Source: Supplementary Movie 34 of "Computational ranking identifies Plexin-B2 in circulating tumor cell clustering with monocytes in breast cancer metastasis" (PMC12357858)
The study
The authors study the transmembrane protein Plexin-B2 (gene PLXNB2, or PB2) in breast cancer cells, and test whether removing it changes how tumor cells behave towards one another in suspension, using CRISPR/Cas9 knockout pools, siRNA and live imaging.

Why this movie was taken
It is the control for two PB2 knockout pools (KO1 and KO2), which are filmed in separate movies. The cells are most likely human triple-negative MDA-MB-231 cells, the line used for these pools. In the standard assay, 20,000 trypsinized cells are placed as a single-cell suspension in a PolyHema-coated flat-bottom well of a 96-well plate and imaged in an IncuCyte. One fluorescence panel. Green marks the tumor cells, probably through the Luc2-eGFP (L2G) label; the caption does not name the fluorophore. No clock is printed; the file has 9 frames, and the interval is not stated (the methods describe monitoring for up to 24 h). Scale bar 300 µm; field 1.70 x 1.27 mm.

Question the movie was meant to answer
How are control tumor cells arranged relative to one another in suspension, and does this change over time?

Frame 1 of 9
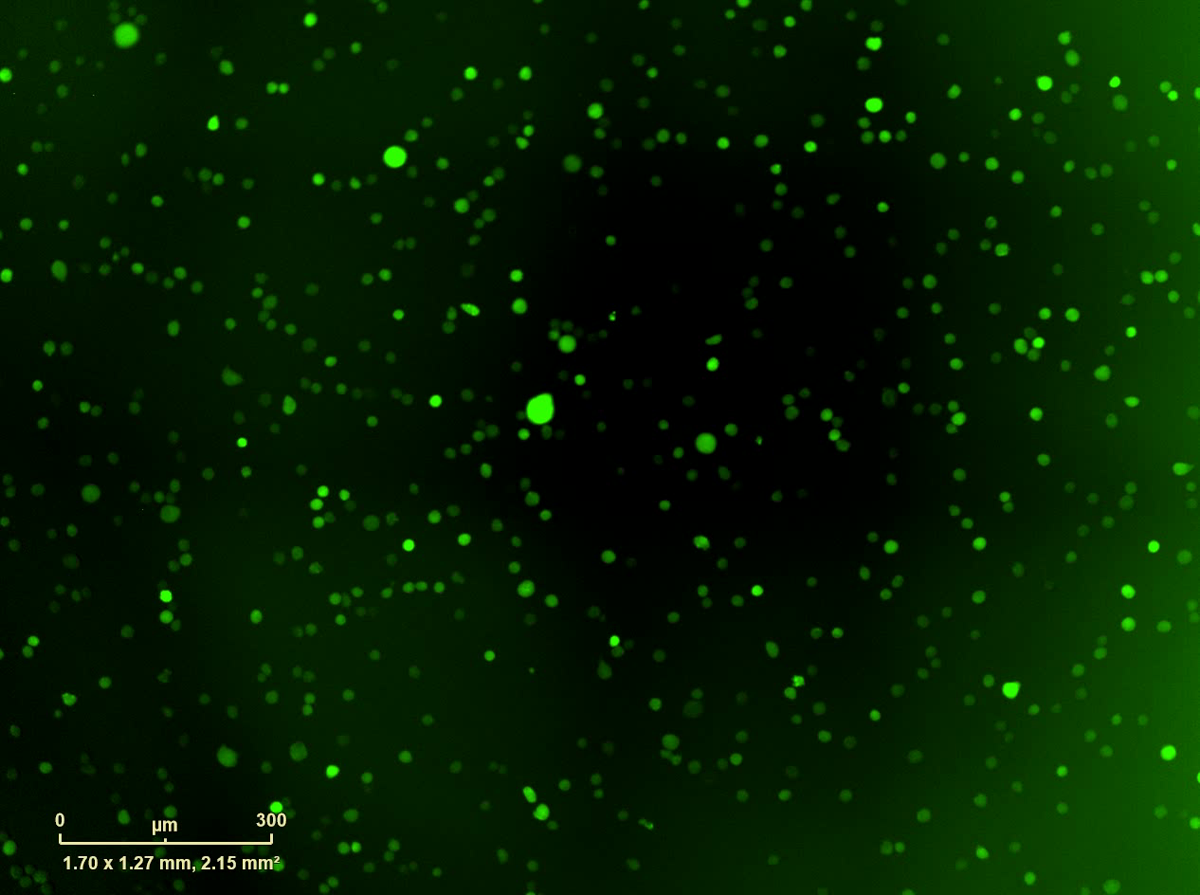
These breast cancer cells have just lost both anchorage and most of their neighbours. Trypsin releases cells by cutting adhesion proteins at their surface, and PolyHema denies them a substrate to spread on, so they settle on the well floor as rounded bodies. The only lasting attachment available is to one another. MDA-MB-231 cells, if that is the line here, are known to have little E-cadherin, so cohesion would have to rest on other surface proteins, such as CD44, which mediates tumor-cell aggregation in related work. Plexin-B2, a transmembrane semaphorin receptor that can signal to the cytoskeleton and to integrins, is a candidate contributor. These control cells keep it and set the baseline for the knockouts.

At the start the population is mostly dispersed: several hundred round cells, about 15 µm across, lie separately over the field. Some touch in pairs or short rows, which could be chance settling, incomplete dissociation or early adhesion; one frame cannot separate these. A few bodies reach 30–40 µm and may be giant cells or compact clumps left from trypsinization. Label brightness differs widely between cells, probably reflecting uneven reporter expression and focal depth, so it is no measure of adhesion.

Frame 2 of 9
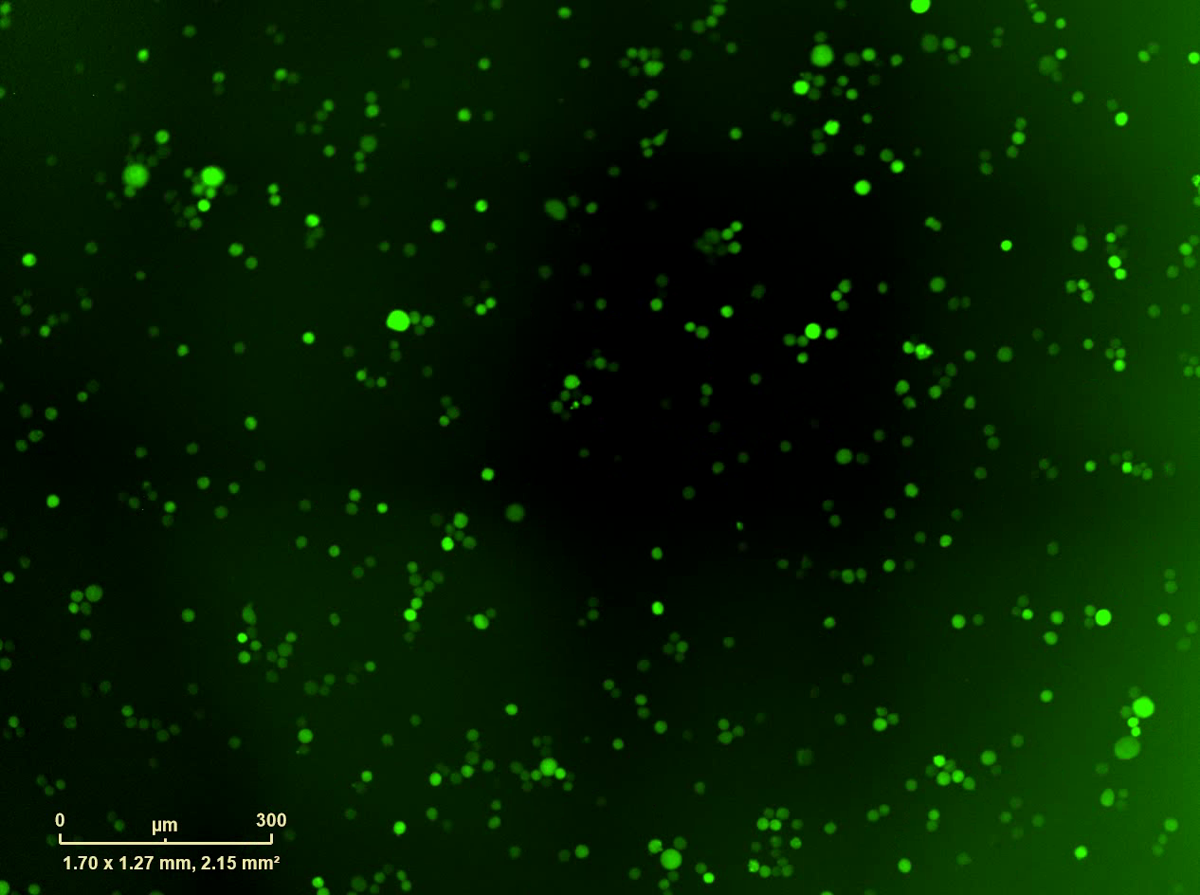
The cells have begun gathering into small, loose groups, the first step of aggregation. Where most lay alone before, many now sit in groups of about three to ten, several beside an unusually large cell or clump, with emptier floor between groups, although many singles and pairs remain. The cells have been rearranged too much to follow most individuals across this interval. Without a surface to crawl on, they were probably carried by settling and convection in the medium, which makes collisions; adhesion would then decide which contacts last.

Within the groups each cell keeps its round outline, and neighbours touch at small points or leave gaps. The cells have therefore not pulled themselves into compact clusters, a step that generally needs strengthened contacts and actomyosin tension. Bonds could still be weak while trypsin-cut surface proteins are replaced, but drift alone could also collect cells this way. Whether the groups stay together and tighten will distinguish adhesion from simple crowding; a role for Plexin-B2 needs the knockout comparison.

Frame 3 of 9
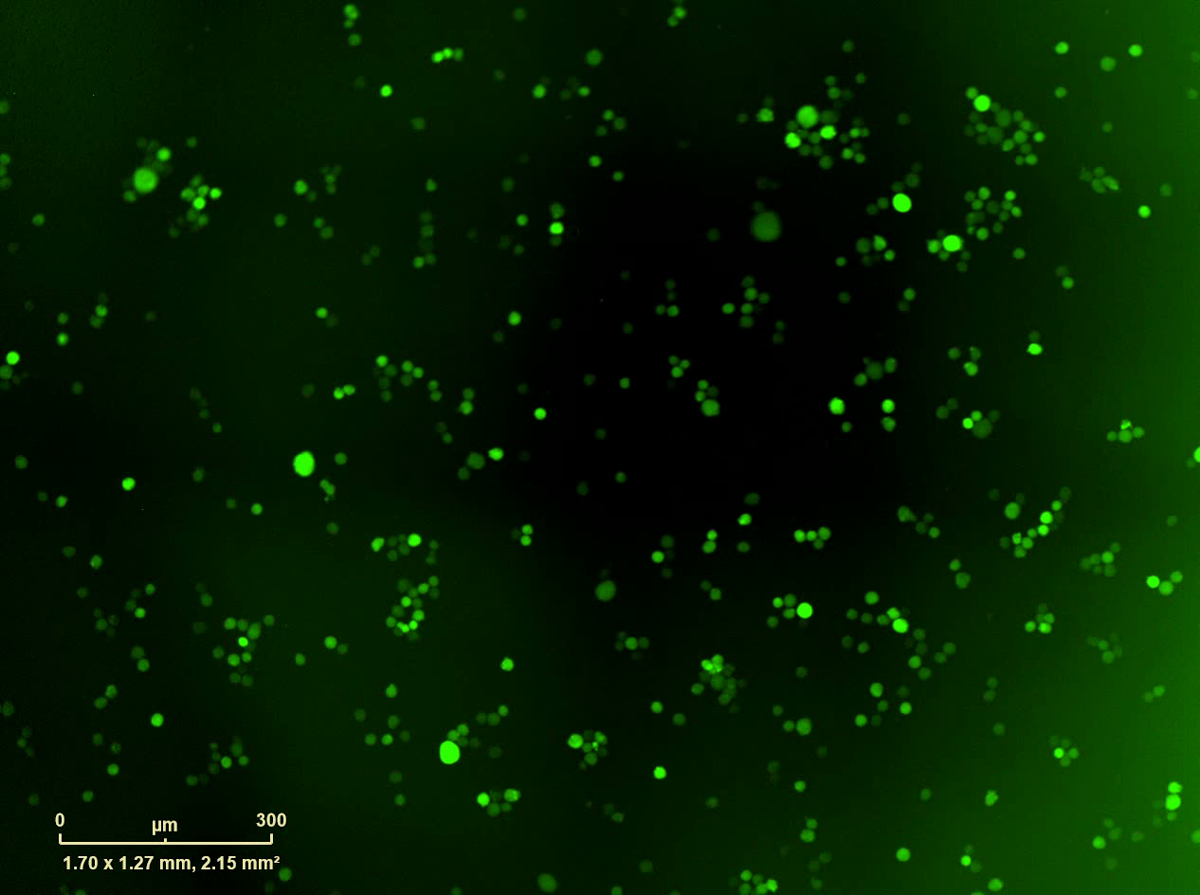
The aggregates are growing, probably because small groups now collide and join as well as collecting single cells. The largest groups hold roughly 15 to 20 cells and span about 100 µm or more, against three to ten before, while many singles and pairs remain. Most displacements are too large to follow, so individual mergers there cannot be confirmed.

Some contacts do last. In one of the two neighbouring groups at the upper left, a bright cell keeps the same small companions above and below it and has moved less than 10 µm, while free cells around it have been rearranged. Yet the very large cell that sat against this group has left, so large cells do not always hold their neighbours. In the big upper assembly, an unusually large cell and its bright companions have shifted together and now lie closer, which favours attachment over passing contact, though a shared current could also concentrate neighbours.

Cells in the new groups stay round, and several groups are open rafts with gaps inside. That fits cells sticking where they first touch, with little spreading of contacts or cortical contraction. Gathering is thus running ahead of compaction, and how firmly these cells are bound remains untested.

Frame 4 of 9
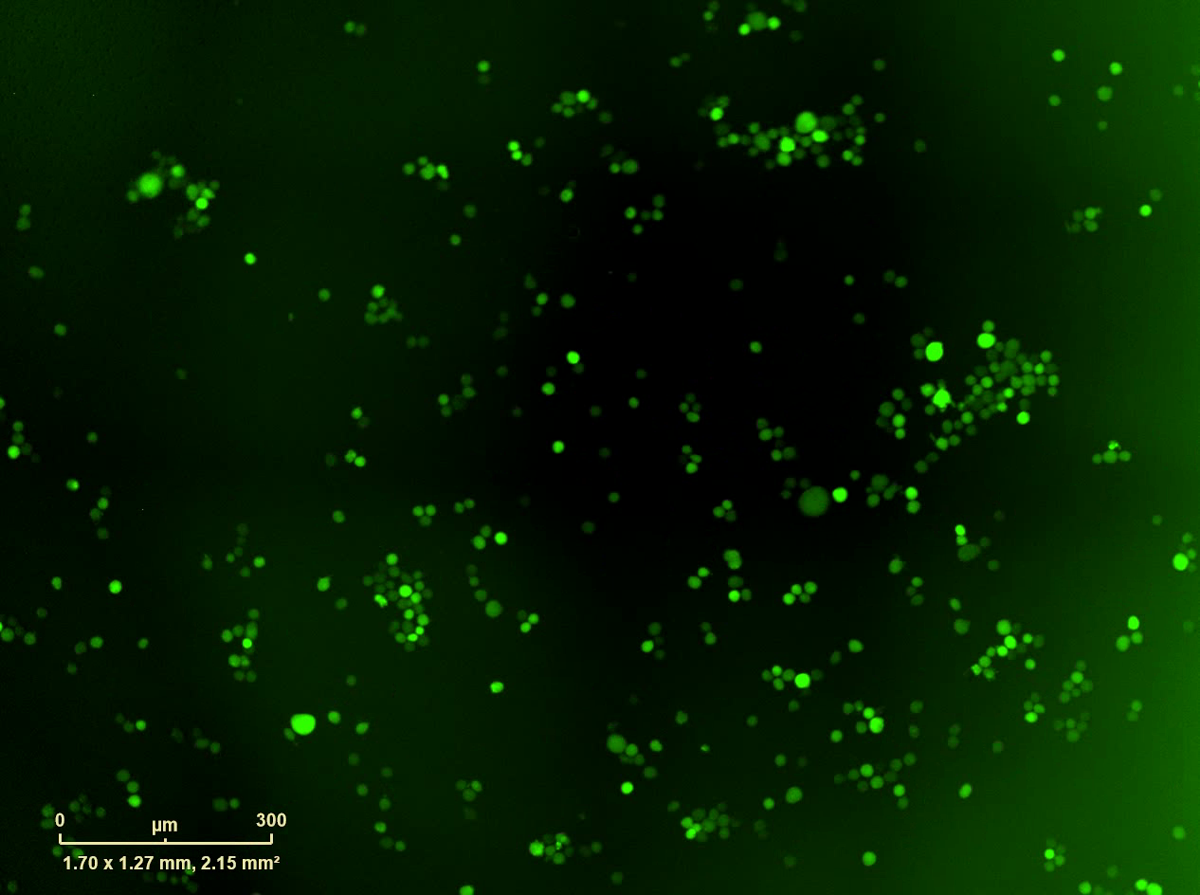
Whole groups are now joining one another, which enlarges aggregates faster than adding single cells could. The clearest merger is at the lower left, where a small arc of cells and the clump beside it have become one group of about 25 that hardly changed place. Near the field's right side, three groups recognisable by their bright cells appear to have travelled roughly 200–350 µm and been gathered into a raft and its satellites. The raft holds about 40–50 cells, against 15–20 in the largest groups before.

Rounded cells are unlikely to migrate that far without a substrate, and a large dim cell nearby shifted the same way by about 430 µm, while the big upper group stayed almost in place. Uneven medium flow therefore probably brings groups together. That upper group kept its large cell, two bright partners and the small cells at its far edge in the same arrangement while a dozen or so cells joined its other side, as expected if contacts outlast collisions. In the travelling groups, co-drift remains possible.

Cells pack more closely in part of the raft but keep round outlines, and its edge trails off in loose chains. Joining thus still outpaces compaction, and many singles remain.

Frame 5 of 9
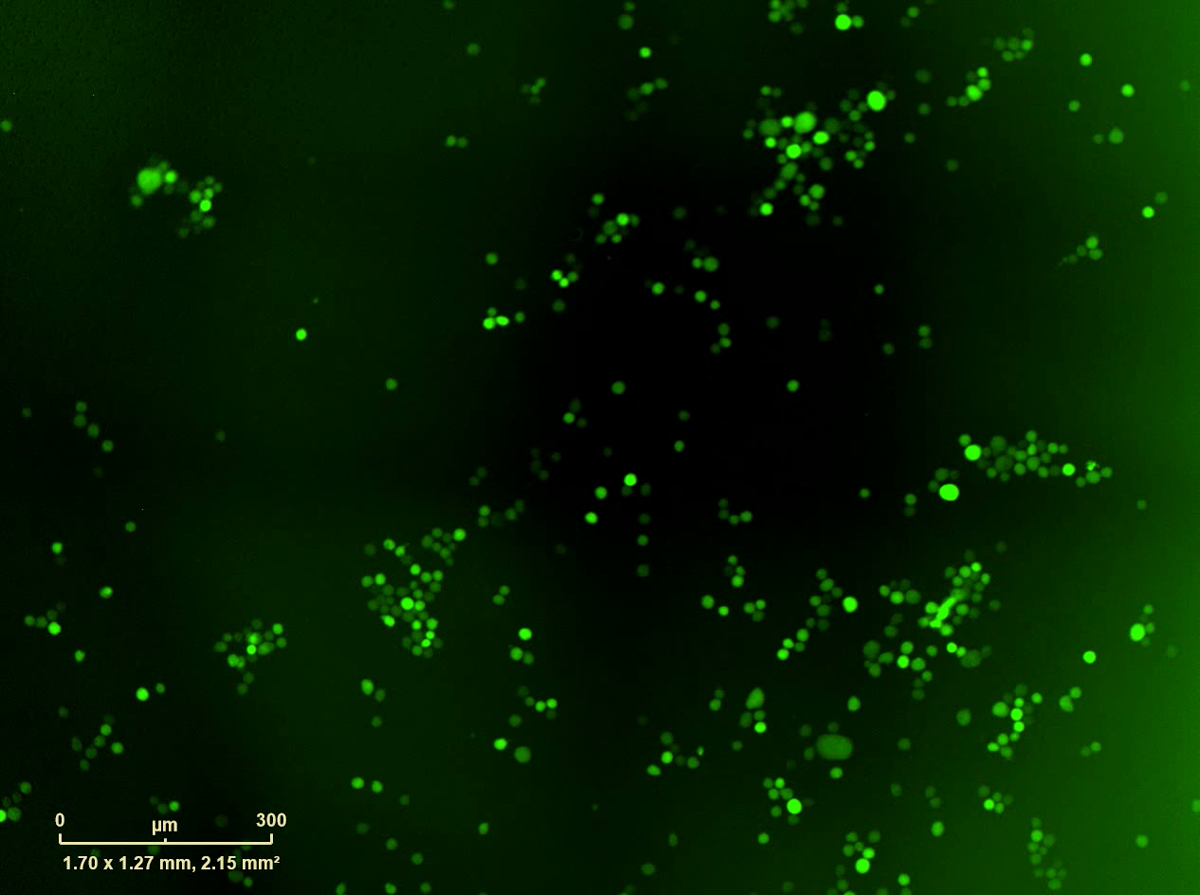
Aggregation continues, but attachments are still reversible: large assemblies can apparently lose members while others grow. The raft on the right, tentatively recognised by bright companions, has been carried about 160 µm and now holds nearer 25–30 cells. Its loose lower chain and satellites are gone from its edge and may have joined the new open assembly below. The 40–50 cells I counted as one raft were therefore probably partly co-drifting neighbours, not one bonded unit.

The big upper group is now among the largest, at roughly 45 cells. Its large cell and two bright partners keep their arrangement, while a new lower arm and another very large cell have been added around them. The lower-left group also stayed nearly in place and has reached about 35 cells, so groups that move little can still collect passing cells. Some smaller contacts survive transport: a bright cell, its small neighbour and a large dim partner appear to have travelled together to the edge of the new assembly.

Most cells remain round in open rafts, with no general compaction. One bright elongated body within the new assembly could be a deformed cell, overlapping cells or motion during imaging.

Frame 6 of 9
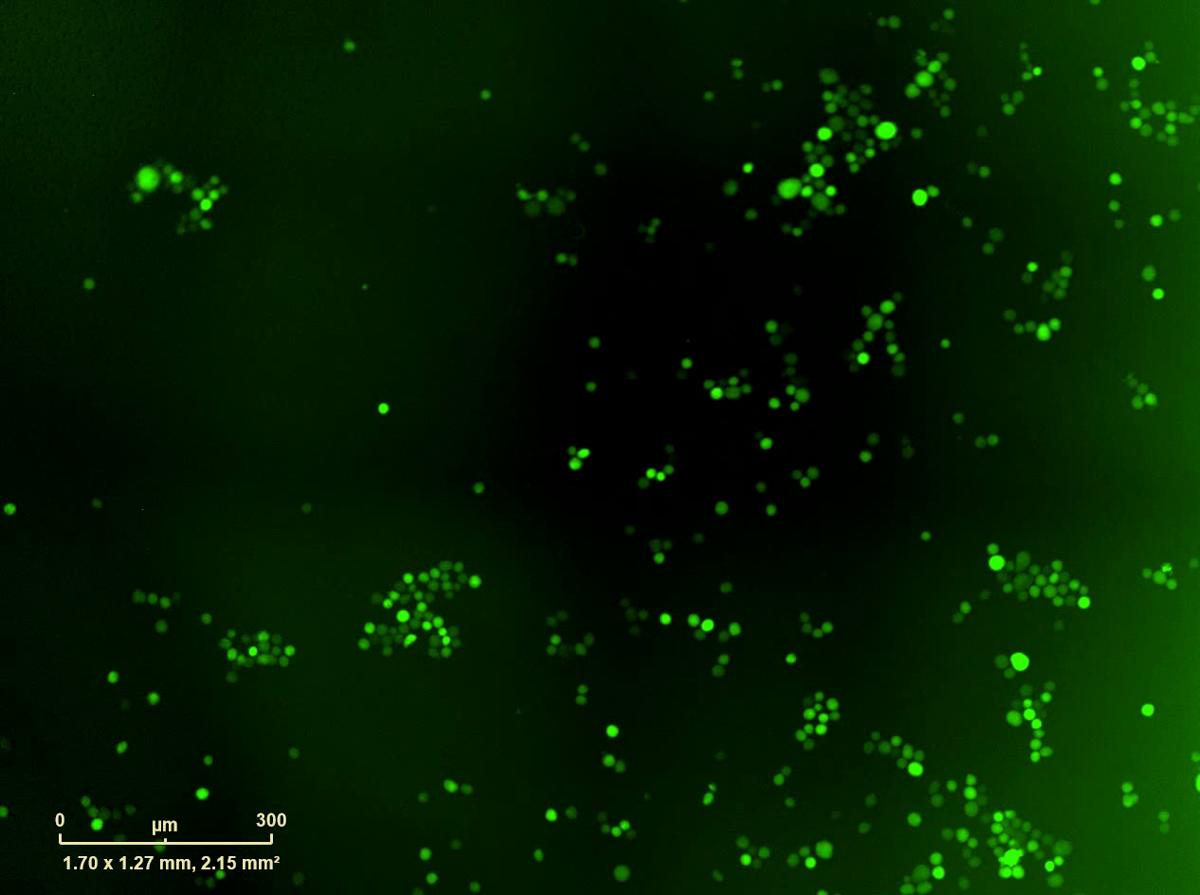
Contacts between these cells are now lasting through transport, the best sign so far that adhesion and not just crowding holds the groups. The right-hand raft, still about 25 cells, has been carried roughly 170 µm and turned slightly, yet a large bright cell and its small neighbour remain at one end and another bright cell at the other. A hooked chain of four cells nearer the centre has kept its shape over about 200 µm.

Nearness alone does not make a bond. Four cells that lay close to the raft's end have kept their own pattern, as they have since frame 3, but have drifted about 100 µm away from it. The very large bright cell on the raft's other side has also separated. Neighbours that part in this flow, beside neighbours that do not, argue against simple co-drift.

The two lower-left groups hardly moved, and the smaller has drawn in its stragglers and packs more closely, which could be early tightening or passive settling. The big upper group has been reshaped into a longer raft: part of it, with its largest cell, appears to have swung round while cells at the far edge kept their pattern, suggesting that contacts can hinge. The elongated bright body I noted probably corresponds to a shorter, irregular patch in the lower-right assembly. Most cells remain round.

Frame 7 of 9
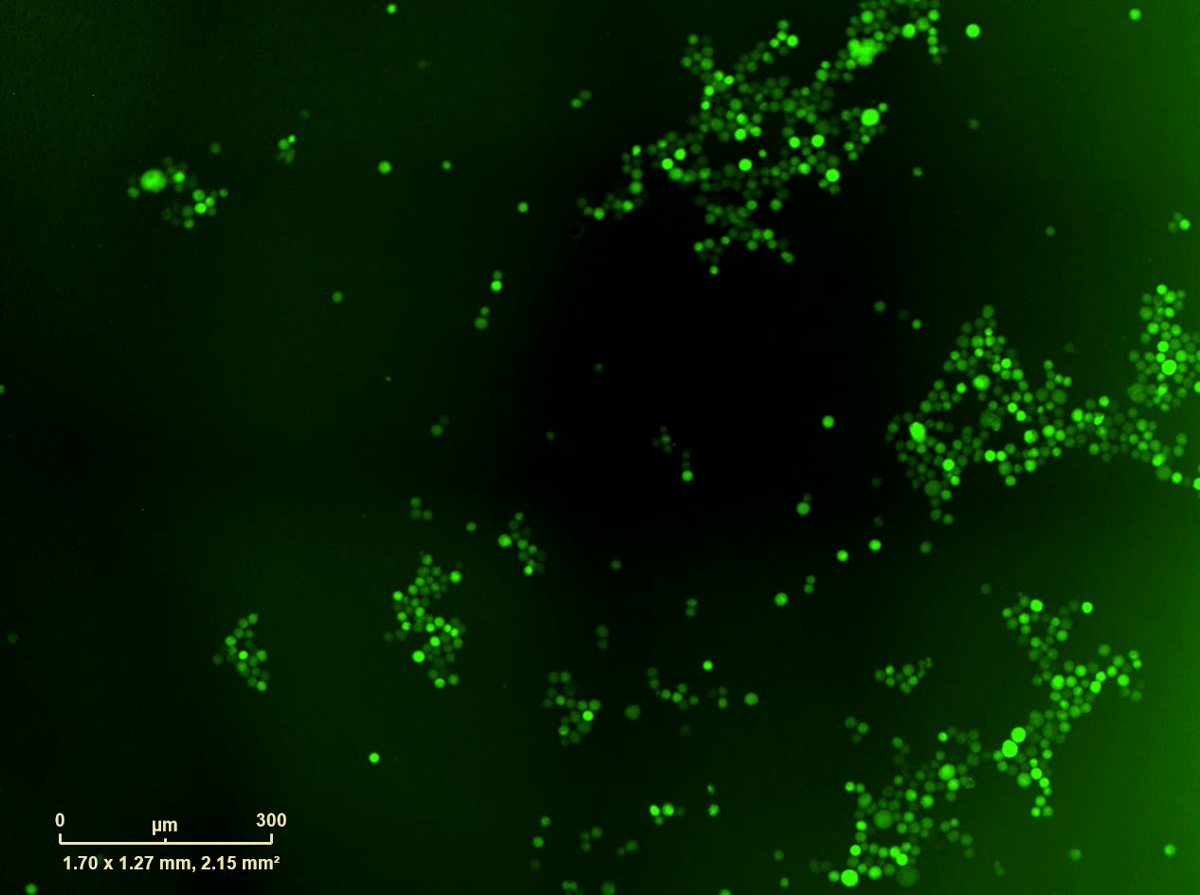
The scattered rafts have given way to three branched networks of roughly 180, 170 and 125 cells within view, against about 25–50 in the largest groups before. The rise is too large for local joining alone. The field now holds about a third more cells than in the previous frame, nearly all of the gain on the side with the networks, so flow probably brought in cells or groups already assembled outside the view. Singles and small groups have also thinned out in the centre, so local cells probably fed the networks too. One network extends beyond the field, and another is two lobes that touch or nearly touch. Too much moved to trace individual mergers.

The networks have arms, narrow bridges and internal gaps, as expected when clusters stick where they first touch and rarely rearrange. Their cells remain round, so contractile compaction still lags behind joining.

The groups on the left stayed nearby without comparable growth, probably because few partners reached them. The smaller lower-left group has opened into an arc, so the early tightening I suggested did not last.

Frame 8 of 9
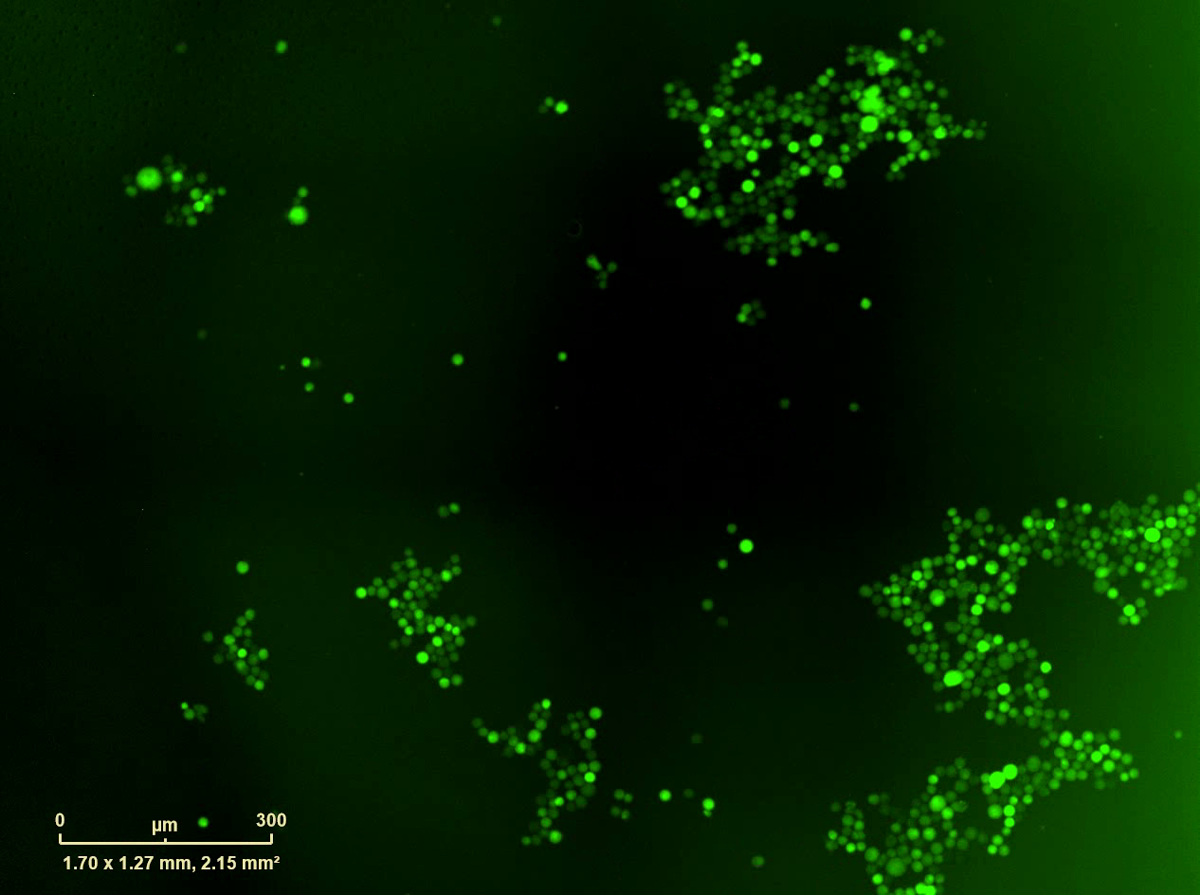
Networks are now joining each other, and they can also break. The end of the middle-right network nearest the lower-right one has moved about 340 µm and turned by roughly 90°, while an arm of the lower-right network has turned by about 40° to meet it. They now form a nearly continuous assembly of close to 300 cells. In both places individual cells keep their neighbours through the turn, so many bonds survive transport while hinges between parts give way.

The upper network has lost its long trailing arm. A chain with the same order of bright and dim cells now lies in the lower centre, about 770 µm away and turned by some 30°, so the arm probably broke off and was carried there whole. It now lies against a local group that had moved only about 90 µm, and they make up most of a new branched chain. The bonds within the arm thus outlasted its attachment to the network.

Elsewhere the upper network has folded: its brightest clump now lies against a bright neighbour once some 90 µm away. Its cells remain round, so swinging at hinges explains this better than cortical contraction, though weak tension is possible. The other left-hand groups hardly changed, again suggesting that encounters limit their growth.

